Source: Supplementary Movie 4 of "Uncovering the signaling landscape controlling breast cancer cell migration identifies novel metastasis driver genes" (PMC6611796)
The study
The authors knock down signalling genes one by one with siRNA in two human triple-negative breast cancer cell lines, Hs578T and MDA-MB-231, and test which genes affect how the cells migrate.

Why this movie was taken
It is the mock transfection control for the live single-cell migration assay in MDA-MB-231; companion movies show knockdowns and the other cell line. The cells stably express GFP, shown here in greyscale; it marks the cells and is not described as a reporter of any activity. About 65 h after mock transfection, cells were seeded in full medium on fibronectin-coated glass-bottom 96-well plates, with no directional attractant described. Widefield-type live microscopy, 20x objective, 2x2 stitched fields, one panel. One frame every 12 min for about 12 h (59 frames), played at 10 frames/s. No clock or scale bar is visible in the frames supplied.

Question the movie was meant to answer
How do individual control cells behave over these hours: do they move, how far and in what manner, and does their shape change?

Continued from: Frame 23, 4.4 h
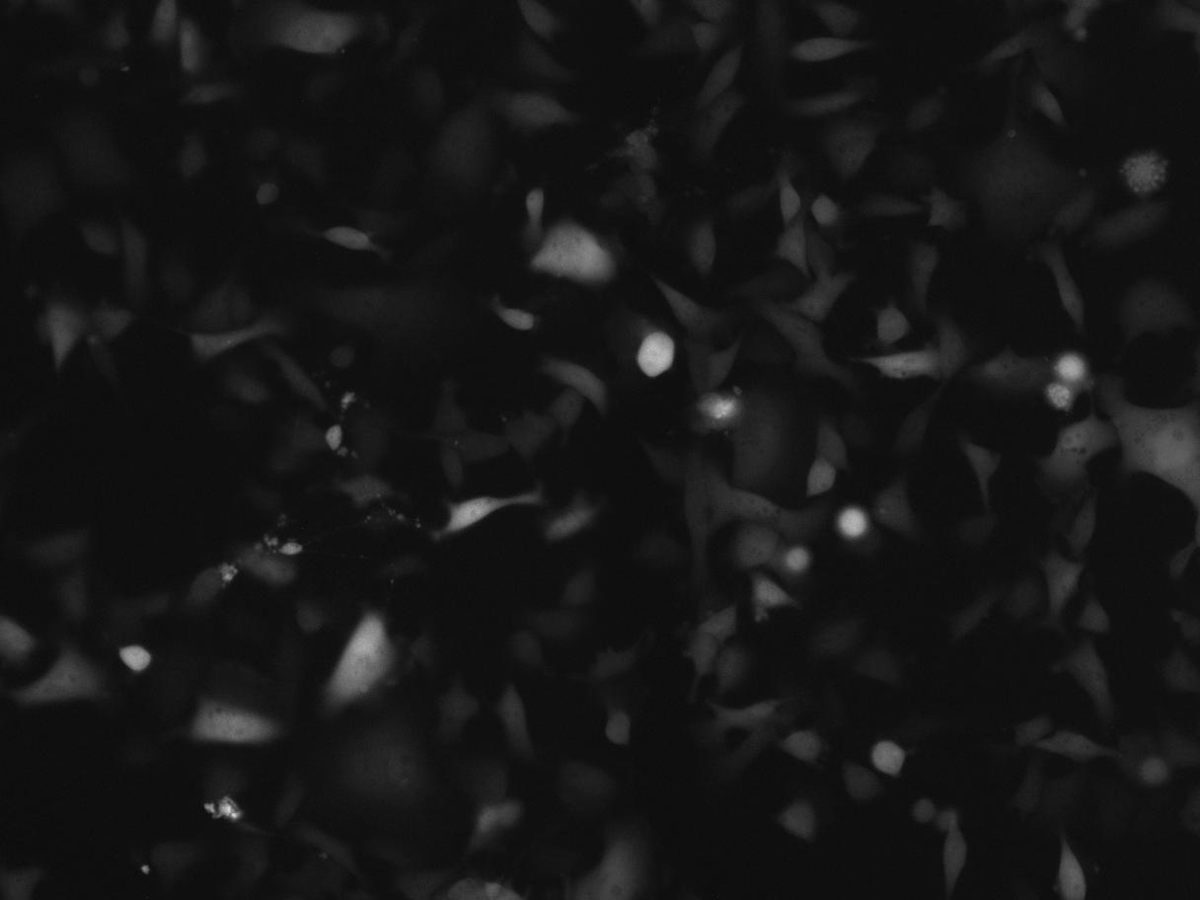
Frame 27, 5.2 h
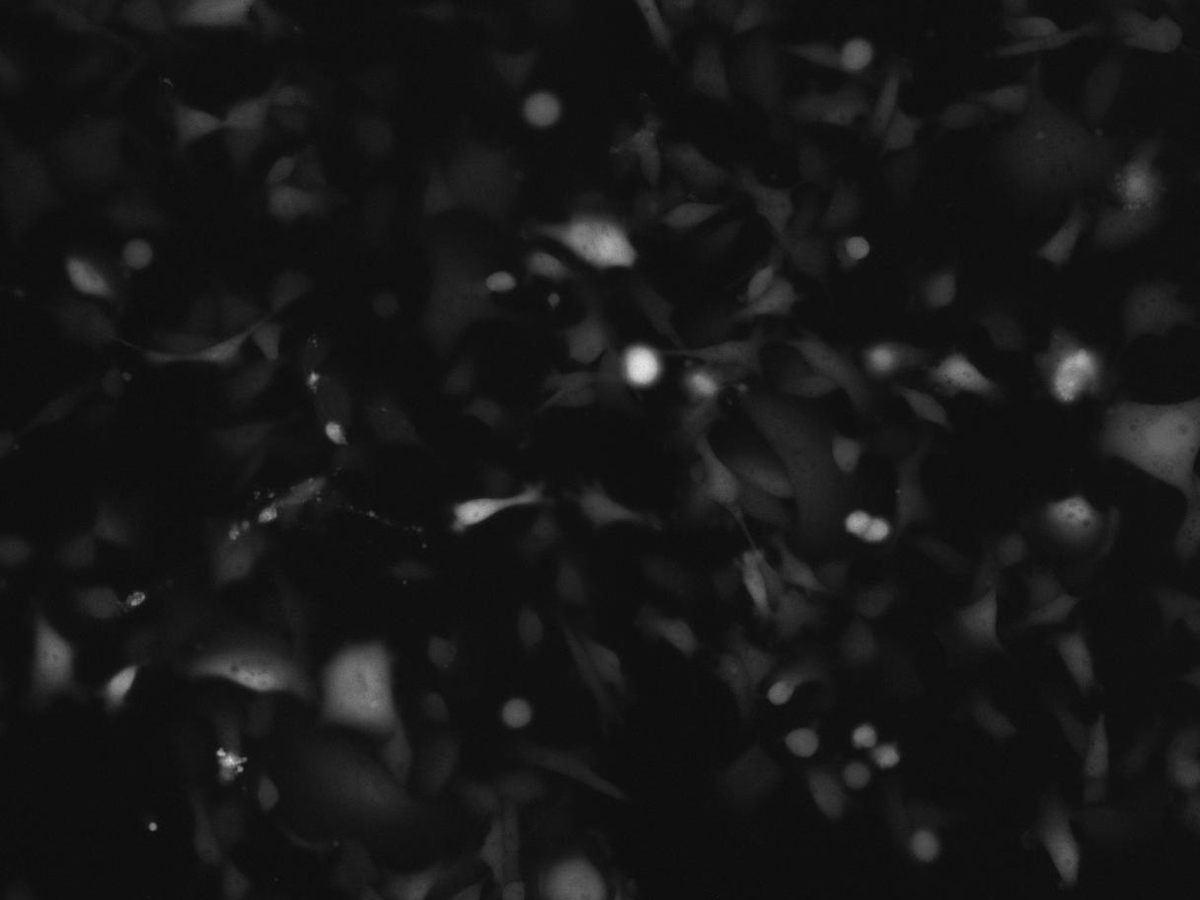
Two more cells divide here. Below and right of centre, a bright smooth sphere becomes two touching, equal cells by 4.6 h. They separate slightly by 4.8 h, then sit pressed together again at 5.2 h, both still round, as expected before daughters rebuild adhesions. Near the lower right, another ball stays round to 5.0 h and is two smaller spheres at 5.2 h. Several new smooth spheres elsewhere could be entering mitosis.

The bright central cell shows the contrast: it re-spreads into a spindle by 4.6 h, recompacts by 5.0 h and is a sphere at 5.2 h, with no daughters. Mitotic entry was therefore wrong for its 4.4 h rounding, which favours reversible contraction; the new rounding is undecided.

At far right, the bright ball and its knobbly neighbour lose their round outlines and become one overlapping, flatter mass, perhaps re-spreading. Below them, a cell travels steadily behind a rounded front. The tapered cell still stretches in place, supporting opposing adhesions.

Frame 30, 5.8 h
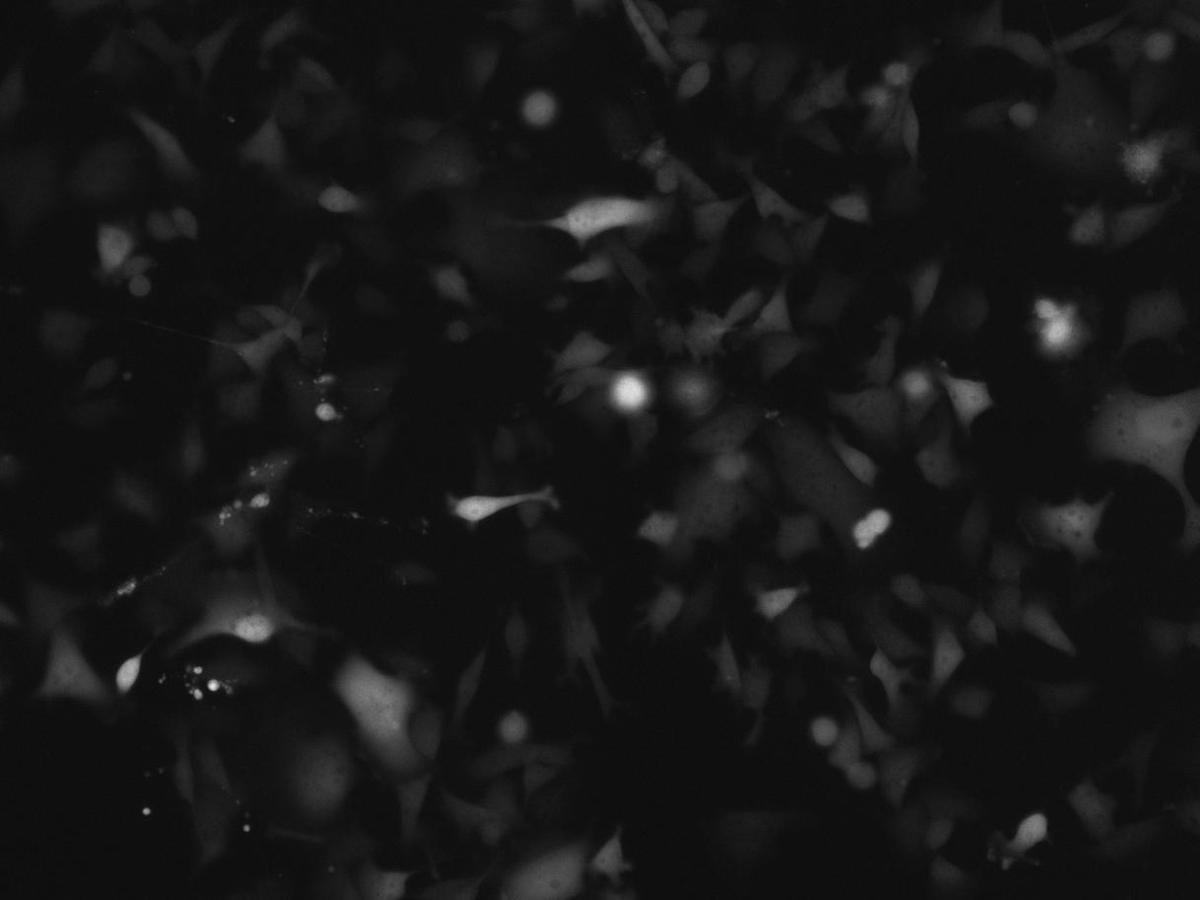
The dividing cells now differ in how soon they rebuild adhesions. Near the lower right, a single ball becomes two smaller spheres by 5.4 h, another good candidate for cytokinesis, and by 5.8 h the pair dims and flattens, as expected if integrin attachments are re-forming. The older pair right of centre turns about its shared contact and loses some roundness but remains compact more than an hour after separating. The bright central sphere drifts without dividing.

Below centre, a spindle rounds by 5.4 h and has apparently re-spread by 5.6 h. The cell touching it withdraws its long process and broadens into a ragged fan, probably shifting from tail tension to Arp2/3-driven spreading.

The far-right mass becomes more lobed, so my suggestion that it was re-spreading now looks wrong; blebbing or death fits better. The lower-left bead cluster scatters into separate beads, strengthening apoptosis. Below the far-right mass, the previously steady traveller turns angular, with several points, suggesting that it has lost its single front.

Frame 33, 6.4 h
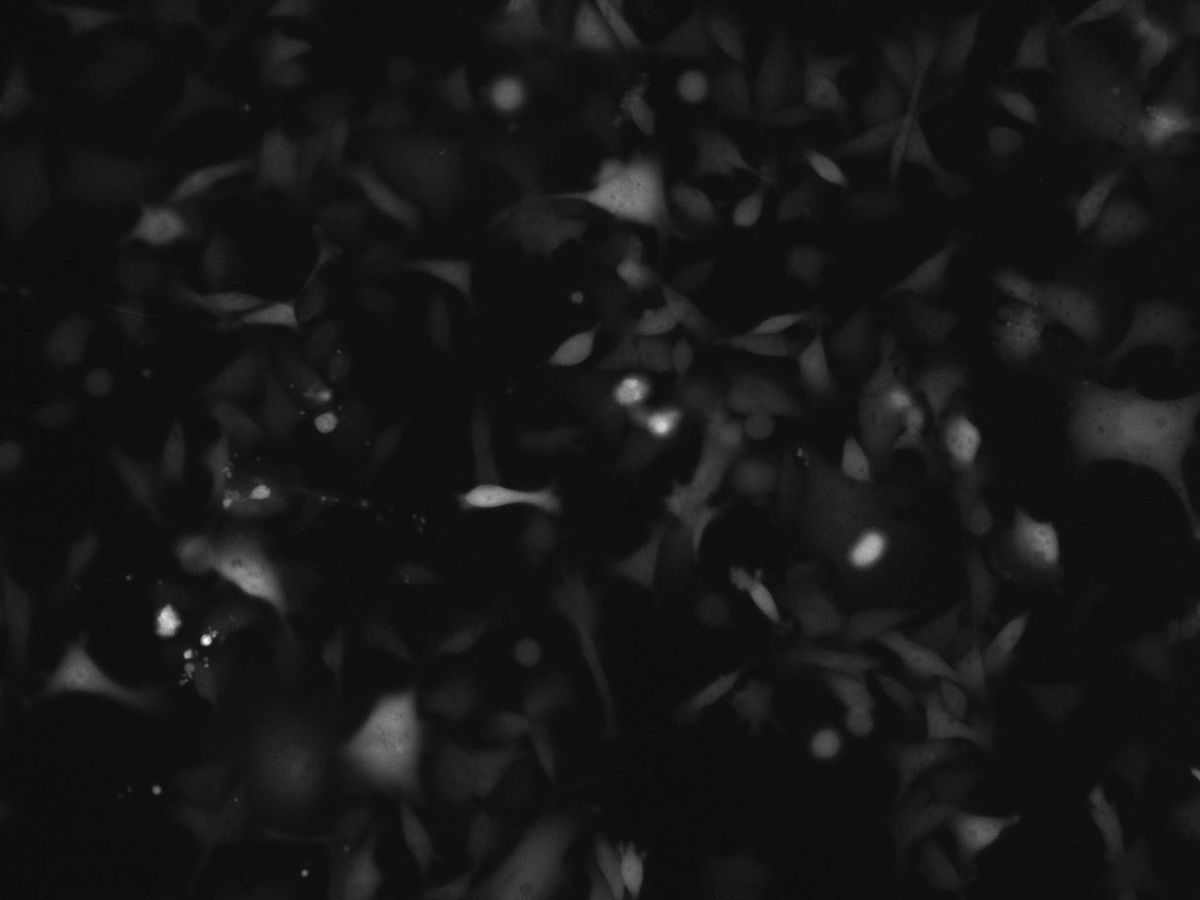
The bright central cell divides, which settles its undecided 5.2 h rounding as mitotic entry: the sphere lengthens at 6.0 h and becomes two similar, separated cells by 6.2 h. Both look lumpy by 6.4 h, probably because the cortex blebs before adhesions re-form. A dimmer ball below centre is two smaller spheres at 6.0 h, another candidate division. The older pair right of centre instead loses its cleft and looks like one oval; one daughter may overlie the other, or cytokinesis may have regressed.

The far-right mass separates into a spindle and a ball by 6.2 h, then dims to a spread cell beside a grainy patch. At least one cell therefore probably re-spread, weakening my death reading; the patch could be a flattening or lysing cell.

At lower left, the bright teardrop-shaped cell turns lobed by 6.0 h and stays so, suggesting apoptosis. The broad upper cell widens its front while keeping its tail, whereas the tapered cell barely advances.

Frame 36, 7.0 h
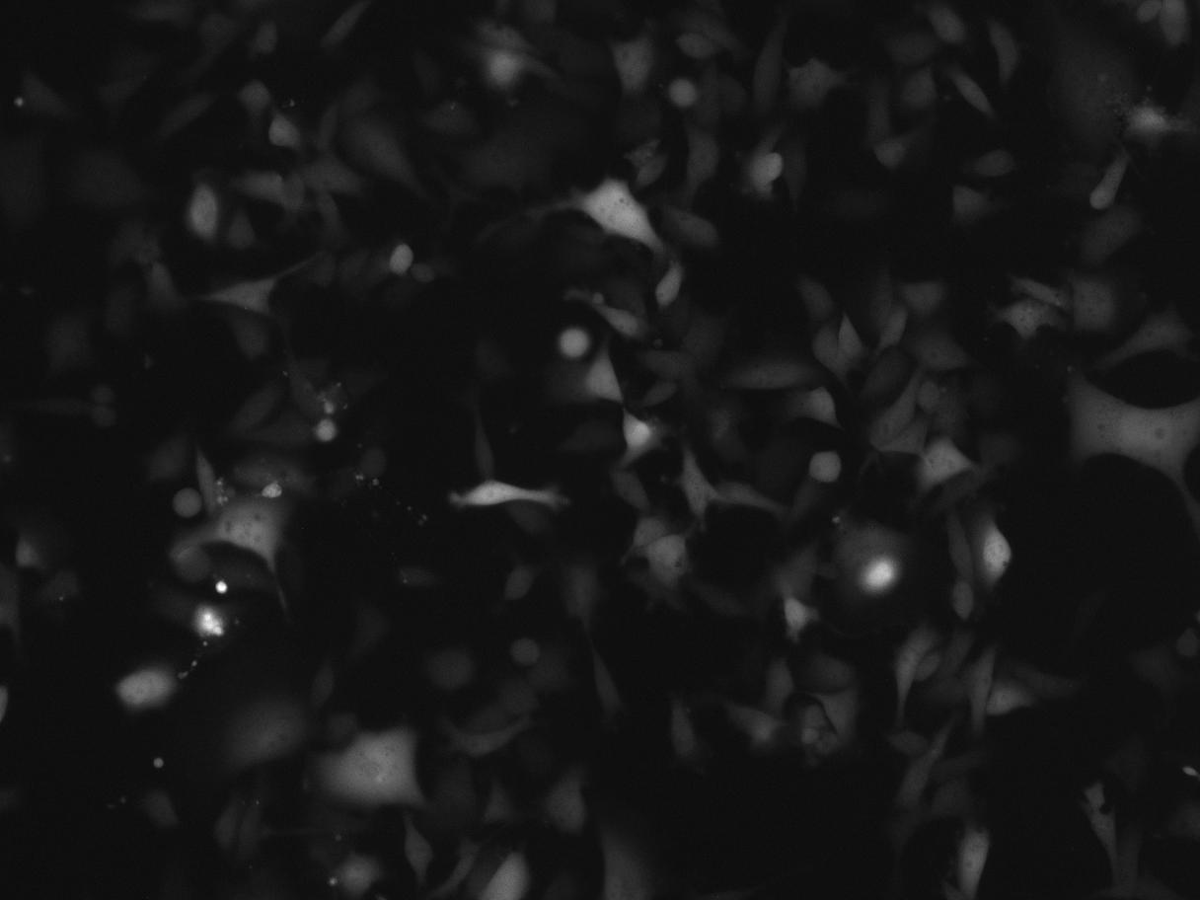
The two daughters of the central division rebuild polarity within an hour of separating. The lumpy pair smooths by 6.6 h, one daughter still round and the other tapering toward it. Both become spindles by 6.8 h and flatter triangles by 7.0 h, supporting temporary post-mitotic blebbing before integrin adhesions re-form. Their facing tips could include a residual midbody bridge, but GFP cannot identify one.

Just above them, a spindle becomes a sphere by 6.6 h and stays round, a new candidate for mitotic entry.

The lower-left triangular cell sends its body into its long process, thinning by 6.8 h and shortening into an oval by 7.0 h: probably myosin pulling the rear forward. The broad upper cell instead loses its wide front and becomes pointed, while the tapered cell stays stretched in place.

The grainy patch at far right grows angular processes, so re-spreading now fits better than lysis. The lobed lower-left cell shifts without spreading, consistent with a carried dying cell.

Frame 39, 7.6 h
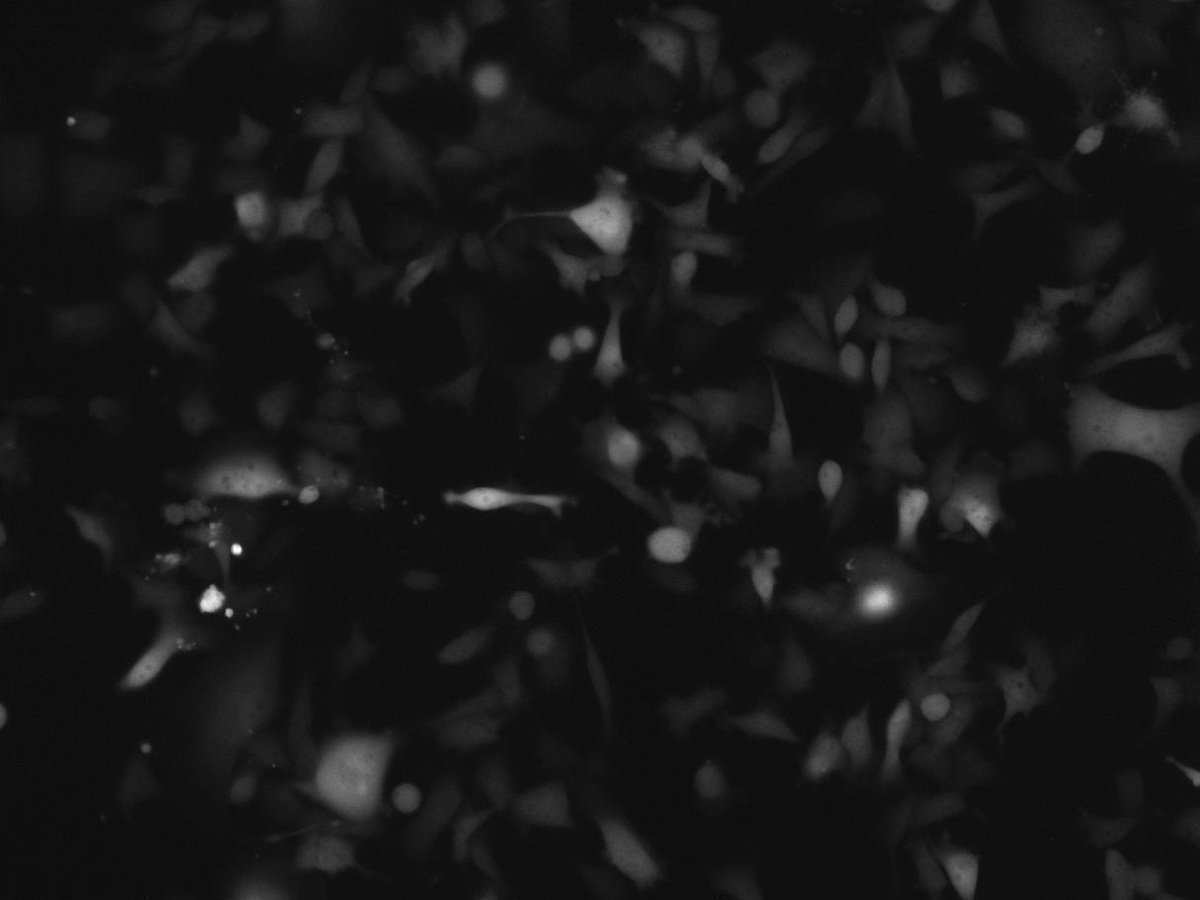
The new candidate for mitotic entry above the two central daughters now divides, confirming it. The cell stays spherical to 7.2 h, looks lengthened at 7.4 h and is two smaller, equal spheres at 7.6 h, about an hour after rounding. The earlier daughters have meanwhile drawn apart in opposite directions. Any bridge between them has probably broken, and sister cells evidently need not share a shape: one is a long spindle, the other compact and rounded.

The broad upper cell rebuilds a front. Its rear stretches into a thread, a side spike visible at 7.4 h withdraws, and by 7.6 h the body is broader with a ragged, probably ruffling edge opposite the tail. Right of centre, a bright triangular cell narrows and advances as a teardrop, a contractile, streamlined form of crawling.

Below centre, a flat, pointed cell becomes a smooth oval by 7.6 h; mitotic entry or reversible contraction are both possible. The lower-left oval re-extends into a spindle, while the tapered cell still stretches in place.

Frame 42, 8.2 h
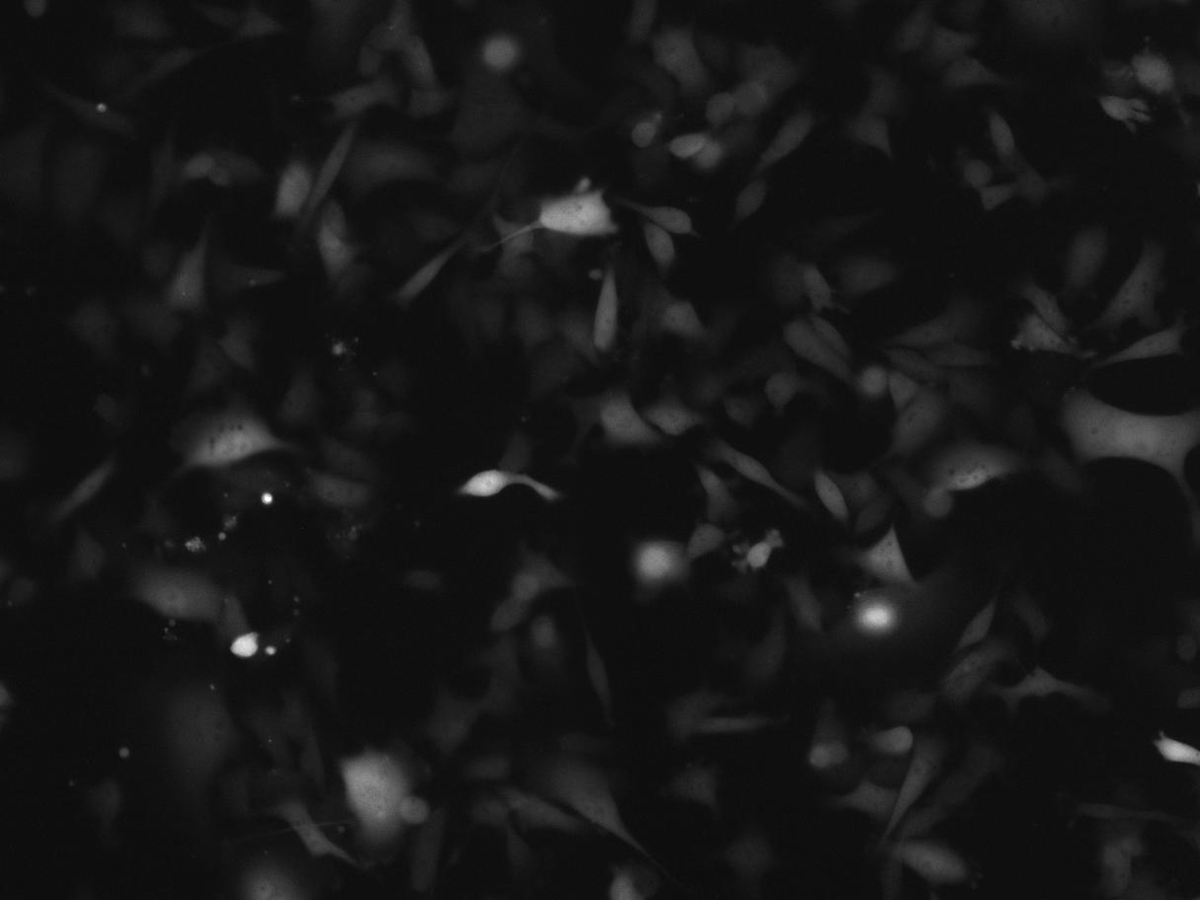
The tapered cell finally breaks its tug-of-war. It stays stretched until 7.8 h, bows by 8.0 h, then both tips pull inward and the body thickens by 8.2 h, probably because adhesions give way under myosin tension. The broad upper cell moves its body toward its thread-like tail, so the ragged edge opposite was not a lasting front, correcting my 7.6 h reading; the tail is probably anchored.

The newest daughter pair re-spreads quickly, already oval and dimmer at 7.8 h and faint and flat by 8.2 h, without obvious blebbing. The oval cell below centre becomes a sphere and remains undivided, favouring mitotic entry.

At lower left, the spindle shortens and spreads into a broad, thin cell. The lobed cell beside it moves with a dim spindle touching it, supporting carriage. Right of centre, another cell becomes lobed and knobbly, a candidate for blebbing or death, while the bright teardrop nearby advances and broadens into a triangle.

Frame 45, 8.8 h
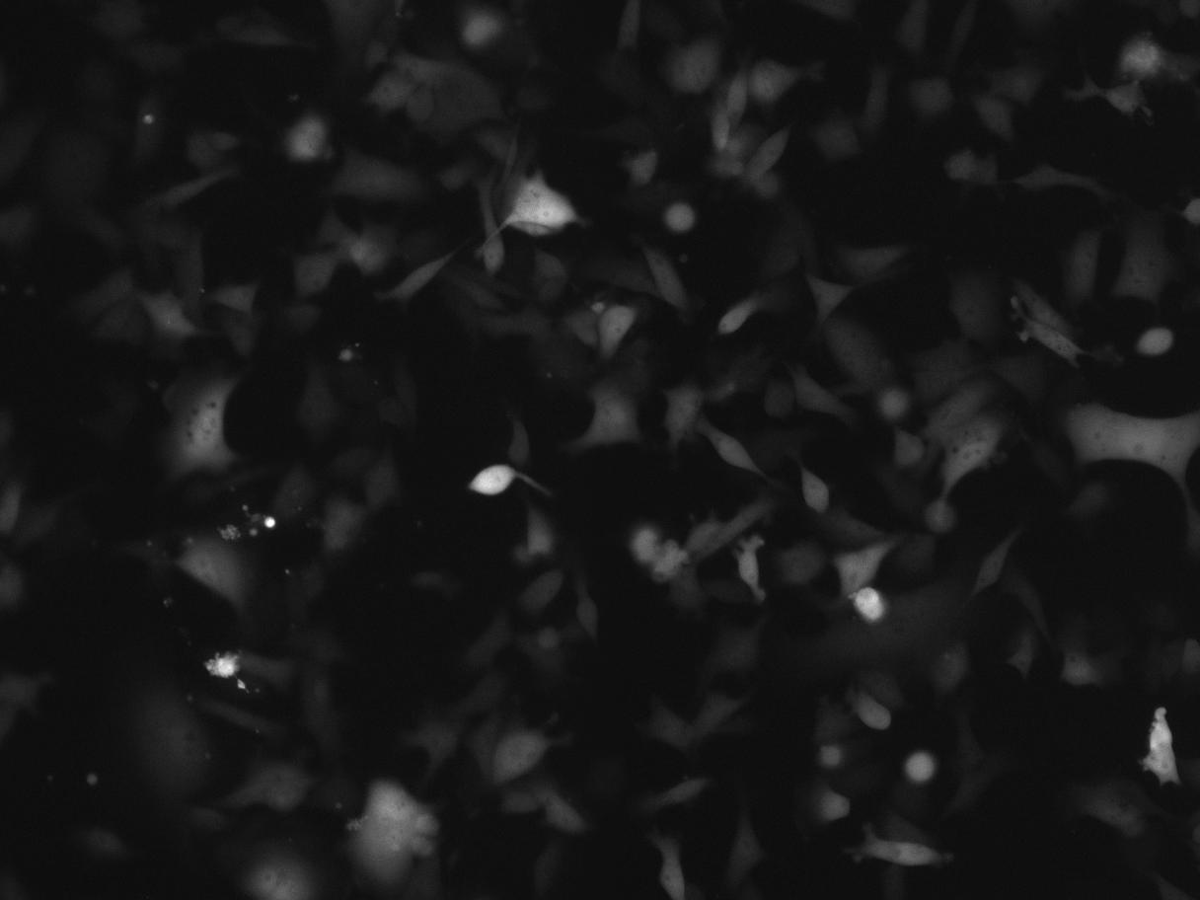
Blebbing leads to three different outcomes here. The lobed cell at lower left breaks into a cluster of small beads from 8.4 h and never re-spreads, which strengthens apoptosis. Right of centre, the knobbly cell grows pointed processes by 8.4 h and is elongated by 8.8 h, so my suggestion of death was probably wrong. At the far-right edge, a bright cell contracts into a blebbed ball at 8.4 h and is lengthening again by 8.8 h, probably a myosin burst followed by reattachment. The sphere below centre becomes two lumpy, adjoining masses by 8.6 h, about an hour after rounding. That fits division with post-mitotic blebbing, although the daughters are not cleanly separated.

The broad upper cell pulls its body further toward its shortening tail and withdraws its opposite corners by 8.8 h, supporting reversed polarity. The tapered cell stays nearly in place while its remaining tail thins. Two newly round cells, one beside the broad cell and one at lower right, are candidates for mitotic entry.

